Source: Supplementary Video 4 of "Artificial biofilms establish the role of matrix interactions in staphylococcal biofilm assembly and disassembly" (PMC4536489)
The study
The authors mix free-living (planktonic) Staphylococcus epidermidis RP62A with chitosan, a stand-in for the bacterium's own matrix polysaccharide, to make artificial biofilms, and study how cells and polymer interact under different conditions, including pH.

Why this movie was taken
It is one of a set of movies of cells with or without chitosan at different pH. This is a high cellular density construct (cells at OD600 1.4, 0.3 wt.% chitosan in tryptic soy broth with glucose) whose pH was raised from 4.3 to 7.3 with KOH; imaging was about 3 h later. Cells are stained green with Syto9; no chitosan label is mentioned for this movie. Single-panel confocal view of one plane, after a title card. The methods describe time series of 150 images at 15 frames per second (about 10 s), 31 × 31 µm; whether the file plays at real speed is not stated, and no clock is printed. Some samples contain small flocs of cells present from the start. Scale bar 5 µm.

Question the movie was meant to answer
How, if at all, do the individual cells and groups of cells move in the construct at this pH?

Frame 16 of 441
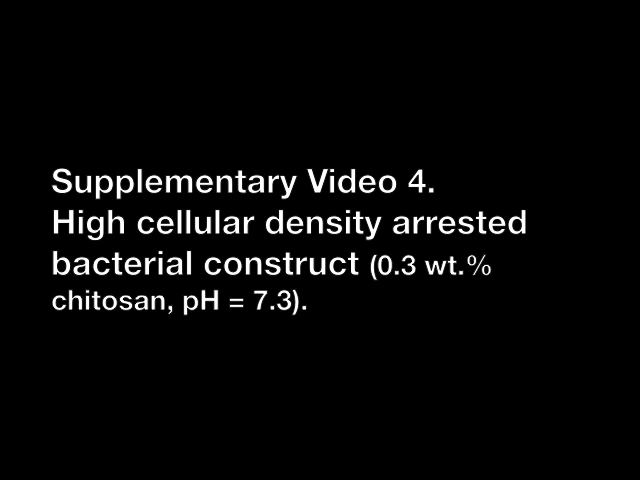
Staphylococcus epidermidis is a spherical bacterium, a little under 1 µm across, with no flagella, so any movement of its cells here should be Brownian or caused by flow. In natural biofilms, its cells are held together by a matrix that includes PIA/PNAG, a partly deacetylated, positively charged polysaccharide. Chitosan stands in for that polymer here. At pH 4.3 most chitosan amines are protonated, so the chains repel one another and stay dissolved, though they can still bind the negatively charged cell surface. Chitosan's pKa is near 6.5, so at pH 7.3 most of that charge is lost. The chains should then self-associate, probably linking cells into clusters or a network.

The experiment asks whether this polymer change alone is enough to immobilise planktonic cells, without the cells building a matrix themselves. Syto9 binds nucleic acids and so marks the cells; the chitosan will be invisible and must be inferred from how they move. A free coccus in water should wander a few micrometres in 10 s, whereas a bound one should only jiggle in place, or move together with its neighbours.

No cells are visible yet. The title card calls the construct "arrested", which is the authors' conclusion and still has to be tested against the cells' motion.

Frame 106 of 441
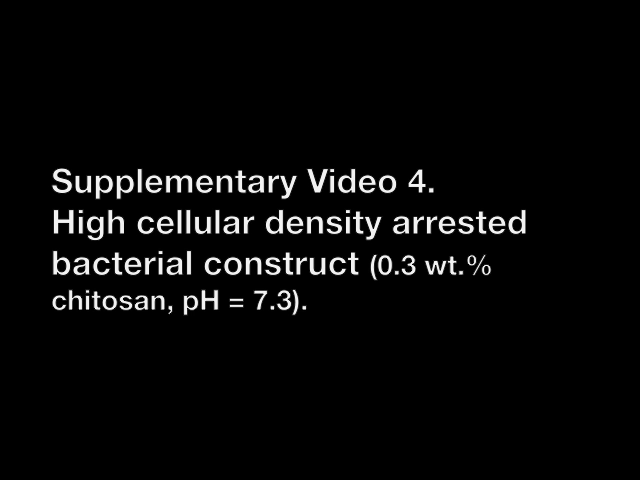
The bacteria are still not in view, because the title card is still showing, so this interval says nothing yet about whether the cells in the chitosan construct move.

One point to add before they appear: slow cells would not by themselves prove that chitosan holds them. Dissolved polymer also thickens the medium, and a coccus in a viscous solution drifts more slowly but keeps getting farther from where it started. A cell bound into a network should instead jiggle around one fixed position, keeping the same neighbours. Cells resting on the glass or packed in a floc present from the start could look equally still, so a single plane may not separate these causes.

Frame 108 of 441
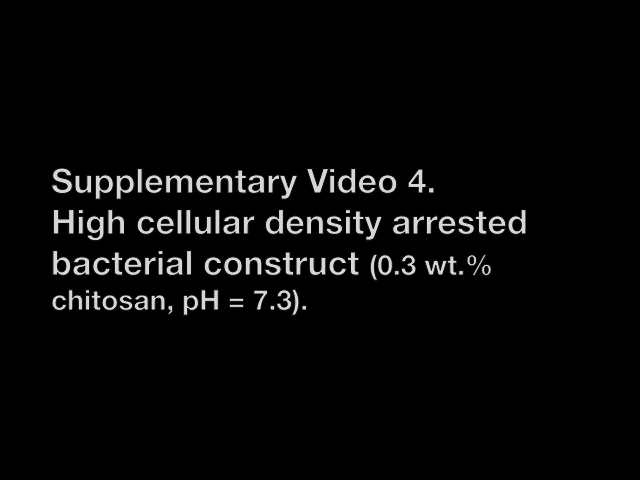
The bacteria and their chitosan surroundings are still out of view: only the title card is showing, and it has begun to fade, so nothing here bears on whether the cells are held or free. If the card dissolves into the recording, any cells that seem to brighten at first will be appearing through the edit, not taking up Syto9 or moving into the focal plane.

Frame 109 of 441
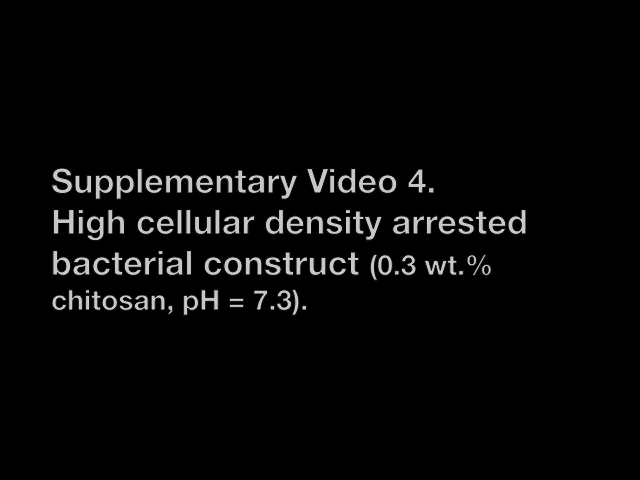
The bacteria are still out of view: the title card has only dimmed a little further, so the interval adds no evidence about whether chitosan holds the cells at pH 7.3. With imaging about 3 h after the KOH was added, the chitosan has probably already lost most of its charge and self-associated, so the recording should show the outcome of that change and not the cells being captured. The motion of the cocci once they appear will therefore be the first real test of the word "arrested".

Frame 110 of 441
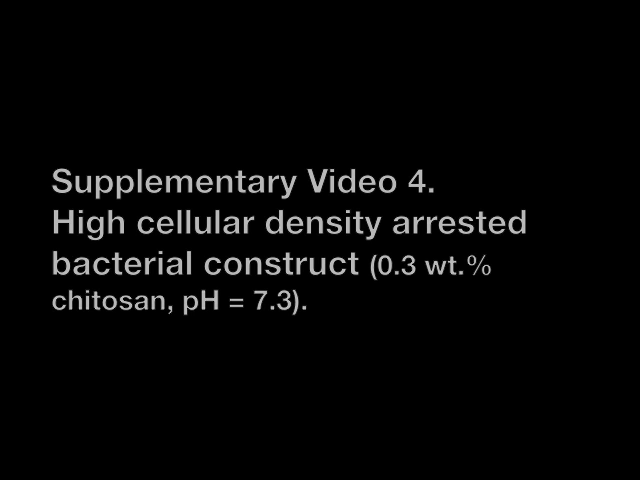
The bacteria are still hidden behind the fading title card, with no Syto9-stained cell visible through it yet, so this interval neither supports nor weakens the idea that self-associated chitosan holds them in place. Whether the cocci jiggle around fixed positions, move together as clusters or drift apart can only be judged once the recording itself is on screen.

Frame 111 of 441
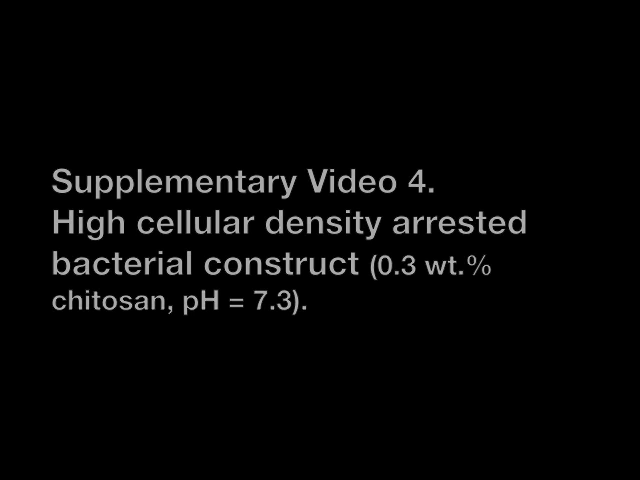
The bacteria are still not in view: the title card has only faded one step further and no Syto9-stained coccus shows through it, so this interval says nothing about how cells or groups of cells move at pH 7.3. The expectation that self-associated chitosan confines them therefore stands untested, with viscous slowing, contact with the glass and pre-existing flocs still open as alternatives.

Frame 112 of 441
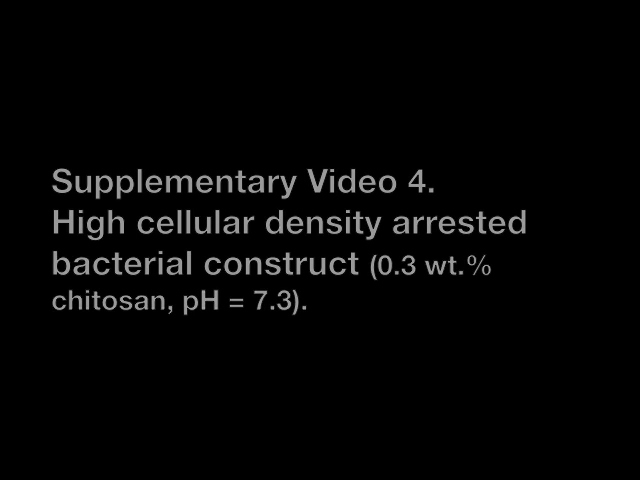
The bacteria are still out of view: the title card has dimmed by one more step with no Syto9-stained cell showing through, so this interval gives no evidence about how single cocci or groups of cells move in the chitosan construct at pH 7.3. Whether they are bound into a network, merely slowed, or free remains undecided until the recording itself appears.

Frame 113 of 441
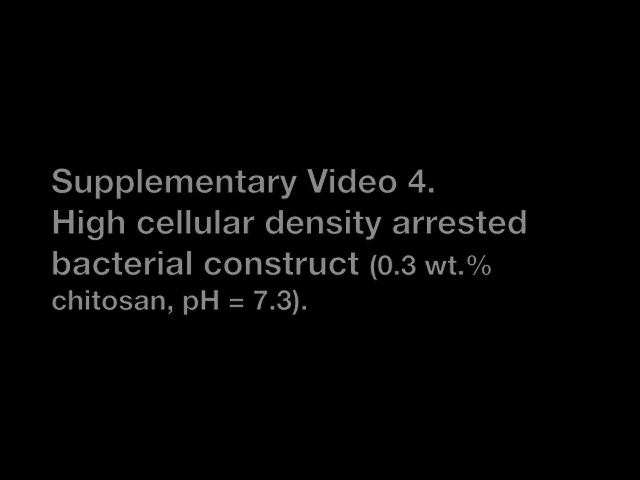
The bacteria remain out of view: the title card has dimmed a little more and no Syto9-stained coccus shows through it, so this interval adds nothing on whether cells or groups of cells move in the chitosan construct at pH 7.3. Confinement by self-associated chitosan is still only an expectation from the polymer's chemistry, to be tested once the cells appear.

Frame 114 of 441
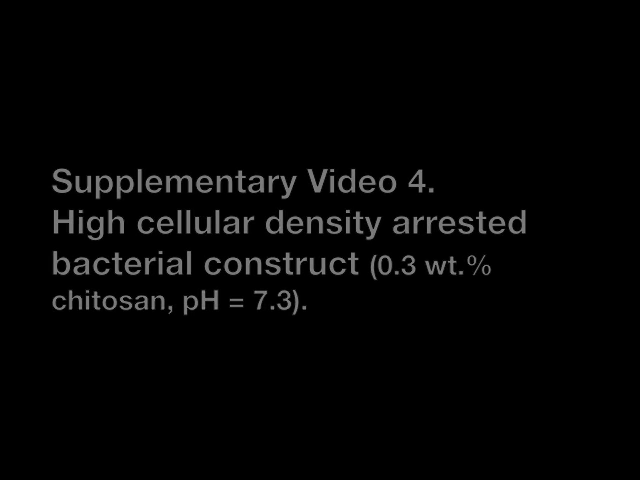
The bacteria are still out of view: the title card has faded one step further against a dark background, with no Syto9-stained coccus showing through, so this interval says nothing about whether cells or groups of cells move in the chitosan construct at pH 7.3. Whether self-associated chitosan holds them, or only slows them, remains open until the recording itself appears.

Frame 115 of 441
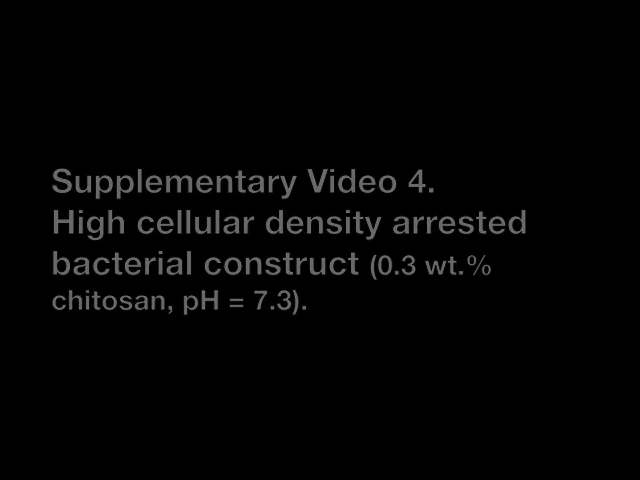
The bacteria are still out of view: the title card has dimmed by another step and no Syto9-stained coccus shows through it, so this interval gives no evidence about how single cells or groups of cells move in the chitosan construct at pH 7.3. Binding into a self-associated chitosan network, simple viscous slowing and free Brownian motion all remain possible until the recording itself appears.

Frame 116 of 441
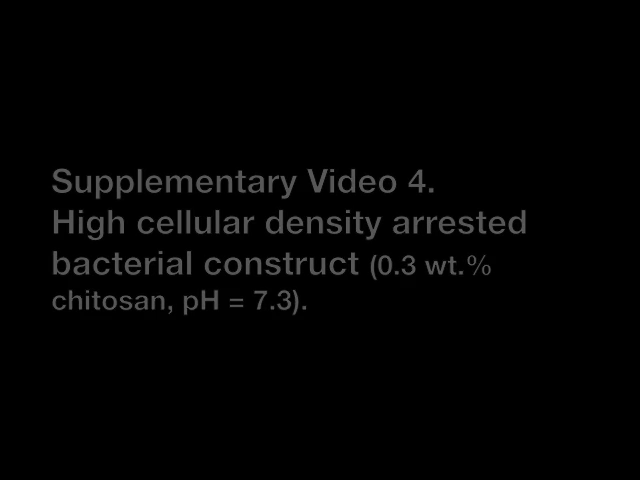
The bacteria are still out of view: the title card has faded one step further and no Syto9-stained coccus shows through it, so this interval gives no evidence about how single cells or groups of cells move in the chitosan construct at pH 7.3. Whether self-associated chitosan holds the cells, merely slows them or leaves them free stays undecided until the recording itself appears.

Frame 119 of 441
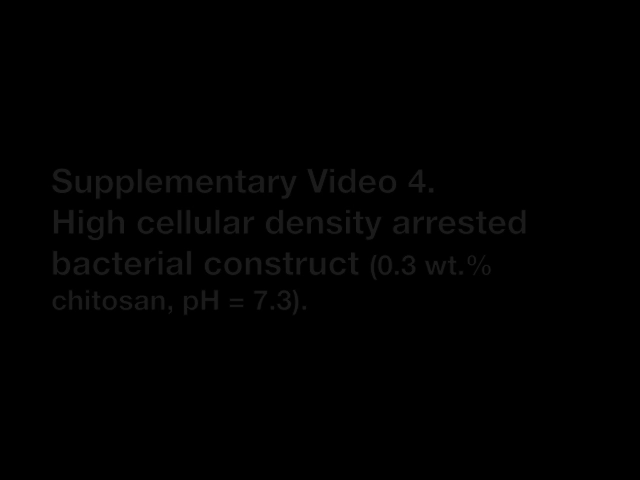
The bacteria are still out of view: the title card has faded almost to black and no Syto9-stained coccus shows through it, even in the dark areas around the text, so this interval gives no evidence about how cells or groups of cells move in the chitosan construct at pH 7.3. The card appears to be fading to black, not dissolving into the recording, so the darkness says nothing about cell density or staining. Whether self-associated chitosan holds the cells, merely slows them or leaves them free is still untested.

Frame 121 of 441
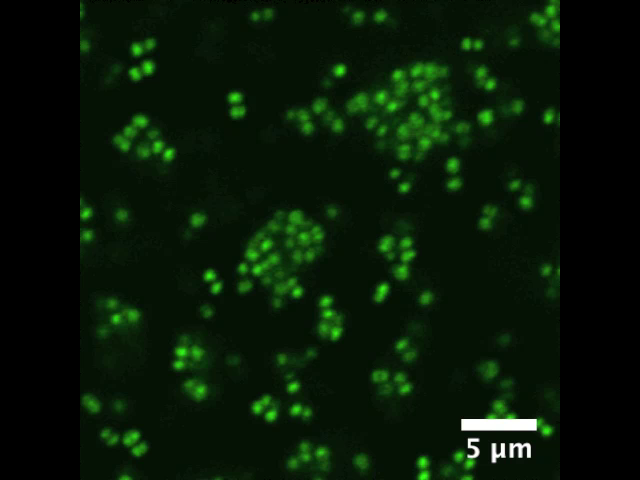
The bacteria are now in view, and they sit as pairs, tetrads and small irregular groups, a few single cocci, and two large flocs of dozens of cells. One floc is about 6 µm across; the other is larger, with a body of about 7 µm and looser arms of cells that stretch it to about 12 µm. The many touching pairs fit staphylococci that divide and stay attached. Division in alternating planes could also build the small groups, so clustering alone does not show that chitosan gathered the cells, and the large flocs may have been there from the start.

Cell-free gaps several micrometres wide separate the groups, so cells do not form a continuous cell-to-cell network in this plane. If the whole construct is arrested, unstained chitosan probably spans those gaps and holds isolated pairs as well as flocs. Dimmer cocci within and between groups probably lie above or below the plane, so some contacts may be hidden. This first view gives positions, not motion: the isolated cells and pairs will be the most telling test.

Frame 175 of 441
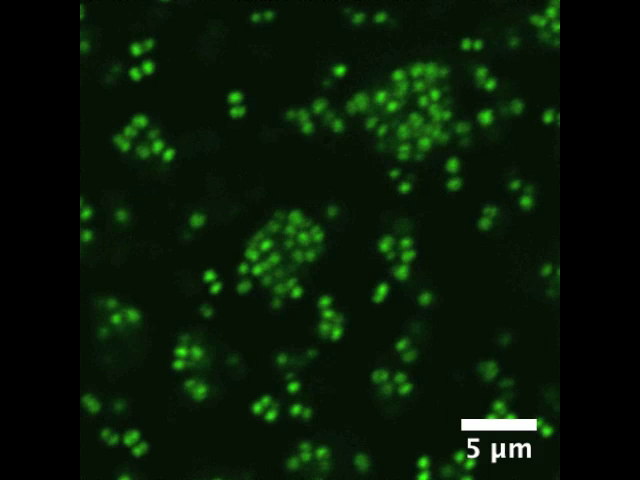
The cocci and their groups are arrested over this interval: single cells, pairs and both large flocs keep the same positions, orientations and neighbours, and no cell ends more than about 0.03 µm from its start. At the 15 images per second given in the methods, this interval lasts about 1.7 s. A free coccus in water should wander a micrometre or more in that time, and in the study's chitosan-free recording a typical cell moves about 0.7 µm. Thickened medium alone would need a viscosity more than ten thousand times that of water.

Size makes no visible difference. Freely diffusing single cells should outrun flocs and pairs should tumble, yet all are equally still, without shared drift. Dim, blurred cells also stay dim, so movement in depth seems restricted too. Contact with the glass does not easily explain cells held at different heights, though a second layer could rest on the first. The best reading is an unstained, self-associated chitosan network spanning the gaps. Slow creep could still go unnoticed over so short a time.

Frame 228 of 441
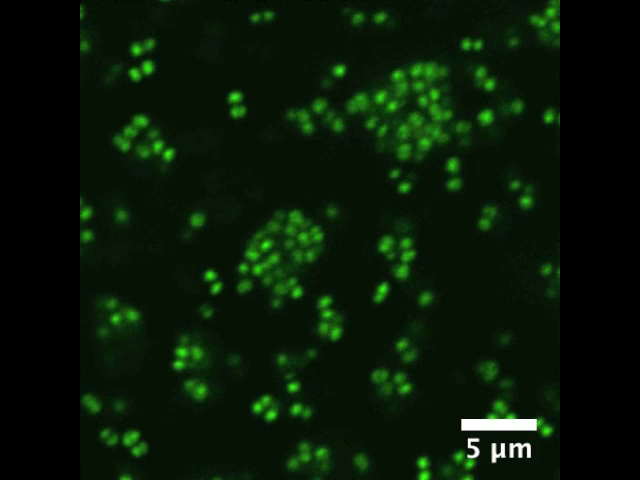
The cocci stay arrested through a second stretch of similar length: single cells, pairs and both flocs keep their places and neighbours, and none has shifted by more than about 0.03 µm, no more than the jitter between neighbouring images. No group turns, sheds a cell or takes one up. Steady creep would have roughly doubled the displacement since the cells first appeared, so fast creep or settling is now unlikely. Diffusion in a very viscous fluid grows only with the square root of time and is harder to exclude.

Stillness does not require a stiff material. Thermal energy is so small that an elastic gel of only a few pascals would hold a coccus this tightly. A sparse, self-associated chitosan mesh could plausibly provide that, even across the cell-free gaps. Because small and large groups are equally still, small groups need no large floc to hold them.

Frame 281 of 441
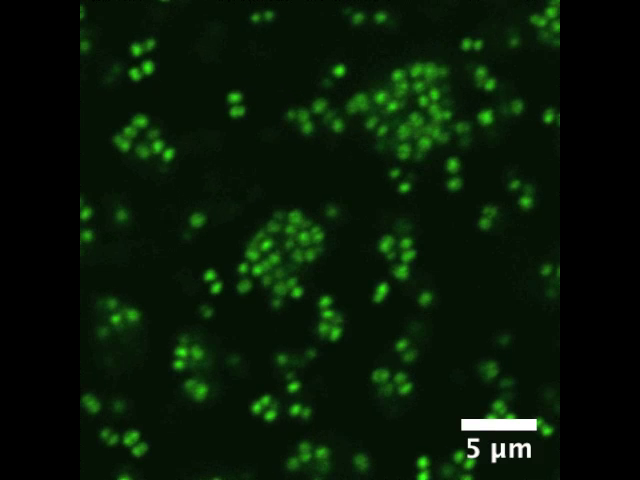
The cocci remain arrested through a third stretch: singles, pairs and both flocs keep their places, orientations and neighbours, and the blurred cells stay blurred. No cell sits more than about 0.05 µm from where it started. Single images show slightly larger offsets in differing directions, but distant cells on the same scan line jitter sideways together, so part of this is scan noise and not thermal rattling in a soft mesh.

Spacing between groups is also unchanged, so there is no sign over these seconds of the chitosan contracting and drawing cells together. A slower contraction over hours cannot be judged here. The recording holds about 150 distinct images, matching the methods, so cells have been followed for about 5 s, and random drift in a purely viscous fluid should have grown about 1.7-fold since the first interval. No such growth is visible, which modestly favours elastic trapping, although movement this near the noise cannot exclude an extremely viscous fluid.

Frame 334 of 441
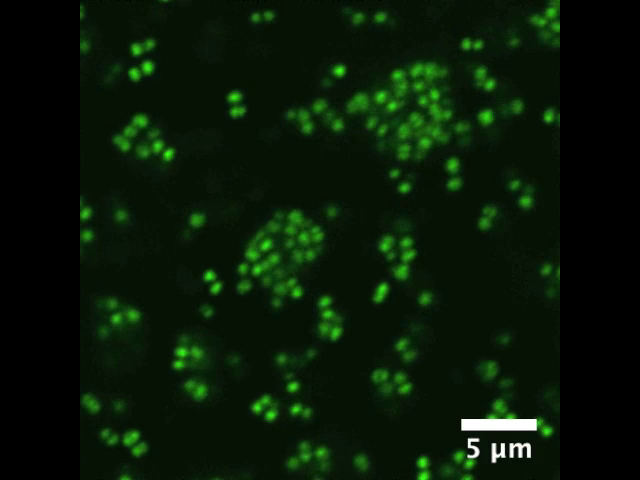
The cocci are still arrested: singles, pairs and both flocs keep their positions, orientations and neighbours. Their offsets since the start are about 0.03 µm at most, no larger than the flicker between images. Cells inside the flocs do not rearrange either, so the flocs behave as fixed packings over this time. At 15 images per second the cells have now been followed for nearly 7 s with no visible build-up of displacement, which again slightly favours elastic trapping in self-associated chitosan over a very viscous fluid.

Stillness does not show when the groups formed: the polymer could have drawn some cells together during the 3 h before imaging. Sparse and more crowded cells also scatter equally, by about 0.03 µm between images. A soft mesh might let single cells rattle more than flocs, but any such difference is below the noise.

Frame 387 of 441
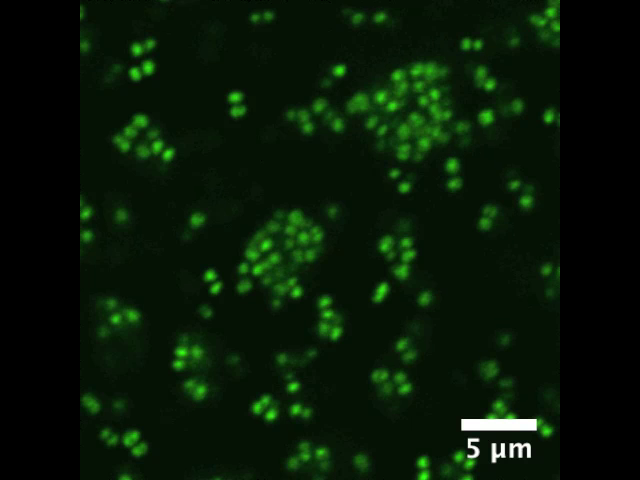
The cocci stay arrested through this interval as well: singles, pairs and both flocs keep their places, orientations and neighbours, and the out-of-focus cells neither sharpen nor fade. No cell is more than about 0.04 µm from its start, no more than the jitter between images. At 15 images per second the cells have been followed for a little over 8 s. Drift in a viscous fluid should have grown just over twofold since the first interval, and no such growth is visible.

Gravity offers a further, weaker clue. A loose floc this size would sink through water at roughly a micrometre per second, so its sharp cells should have changed within seconds. The floc is therefore not hanging free in a water-like fluid. A chitosan network acting as a weak solid could carry its weight, but a fluid several hundred times thicker than water would slow sinking to a few nanometres per second, too little to see. Flocs resting on a surface or on other cells would also look the same, because the height of this plane is unknown.

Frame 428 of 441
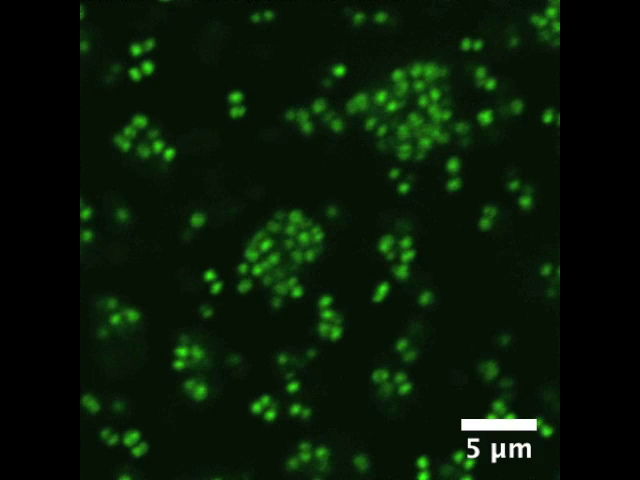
The cocci remain arrested almost to the end of the recording. Singles, pairs and both flocs keep their positions, orientations and neighbours, and offsets of about 0.04 µm or less stay within the jitter between images, with no shared drift above about 0.01 µm. At 15 images per second the cells have been followed for some 9.5 s. Viscous drift should have grown about 2.4-fold since the first interval, and no clear growth has appeared.

So at pH 7.3 neither single cells nor groups visibly move. The likeliest cause is unstained, self-associated chitosan acting as a soft network across the cell-free gaps. The study's companion recordings support this: cells without chitosan wander, and cells in the same mixture at pH 4.3 still move, though more slowly. Chitosan is therefore an imperfect stand-in for PIA/PNAG. In the companion recording of a natural S. epidermidis biofilm raised to pH 7.3, most cells hold their places but a minority do move.

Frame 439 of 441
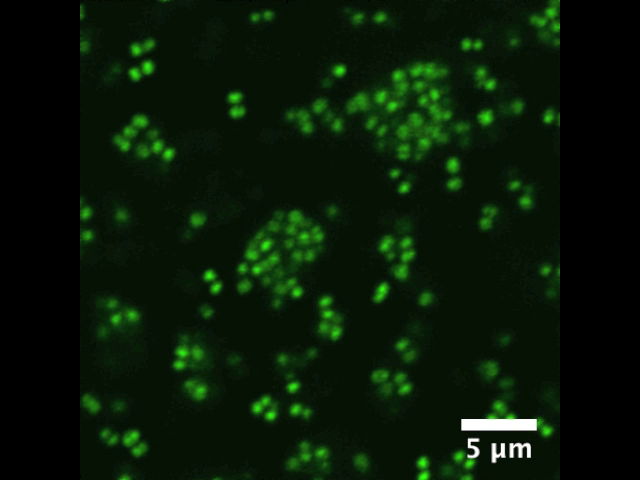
The cocci stay arrested to the end: single cells, pairs and both flocs keep their places, orientations and neighbours, with offsets still within the jitter between images. Over about 10 s, keeping lone cocci within about 0.04 µm by viscosity alone would need a fluid tens of thousands of times thicker than water. In other work, dissolved chitosan was about 14 times thicker than water at 0.2 wt.% and about a hundred times at most at 0.5 wt.% (PMC8512588). The study's recording of the same 0.3 wt.% mixture at pH 4.3 agrees: most cells there move several tenths of a micrometre in the same time. Simple thickening is therefore very unlikely, and chains associated into a network, probably after losing charge at pH 7.3, fit better.

This stillness says nothing about cell health. Brownian motion moves living and dead cocci alike, and Syto9 stains both, so the arrest reflects the surroundings. Whether cells bind the polymer or are merely caged by it cannot be told here.

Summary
Staphylococcus epidermidis has no flagella, so free cocci in this construct should move only by Brownian motion or flow. Raising the pH from 4.3 to 7.3, about 3 h before imaging, should have removed most of chitosan's charge and let its chains associate. The movie shows only the outcome. After the title card, cocci are in view from frame 121 as singles, pairs, tetrads, small groups and two large flocs.

From frame 121 to 439, about 10 s at the 15 images per second given in the methods, all keep their positions, orientations and neighbours. The typical cell ends about 0.015 µm from its start and none more than about 0.05 µm away. No group visibly turns, gains or loses a cell, and floc cells do not rearrange. Because isolated pairs are as still as flocs across cell-free gaps, the cells are probably held by unstained chitosan acting as a soft network, which need be only a few pascals stiff. Thickened liquid alone would need a viscosity tens of thousands of times that of water.

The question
Neither individual cells nor groups visibly move: there is no wandering, tumbling, shared drift or rearrangement, only offsets no larger than the jitter between images. For movement in this plane over seconds, the movie answers clearly; frames 121, 175, 228, 281, 334, 387, 428 and 439 show it, and comparing 121 with 439 is the simplest check.

This movie alone answers only partly why, because chitosan is unseen and the depth of the plane is unknown. The study's companion recordings help. Over a similar 10 s, cells without chitosan typically move more than a micrometre, and cells in the same 0.3 wt.% mixture at pH 4.3 typically move about 0.4 µm. Dissolved chitosan therefore slows cells, while arrest appears with the higher pH. That chain association is the cause remains an inference. Creep over minutes, movement below about 0.03 µm and the moment of arrest lie outside the recording.

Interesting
1. Isolated pairs stay still although micrometres from other cells in this plane. Chitosan may span the gaps, so arrest may not need cell contact (fairly confident, though contacts above or below are hidden). Labelled chitosan and tracer beads of several sizes would reveal the network and its mesh size.

2. Many cocci sit in touching pairs and tetrads. Pairs are also common in the companion recording without chitosan, so many were probably attached before mixing; some may be sisters that divided during the 3 h after the pH change and were kept together by the gel (low confidence). Mixing two differently labelled strains and following them for hours would separate division from gathering by polymer.

3. The large flocs keep their internal packing. They may be held by the bacterium's own PIA/PNAG as well as chitosan (low confidence); clustered cells also appear in the pH 4.3 recording, so clustering need not await the pH rise. Imaging before the pH change, an ica mutant lacking PIA/PNAG, and separate dispersin B and chitosanase treatments, with each enzyme's specificity checked, would test this.

4. A companion natural S. epidermidis biofilm raised to pH 7.3 has a minority of moving cells, whereas this chitosan construct has none. The natural matrix may respond to pH differently from chitosan (moderate confidence that the behaviours differ, low on why). Following both through the same pH steps would show where each holds or frees its cells.

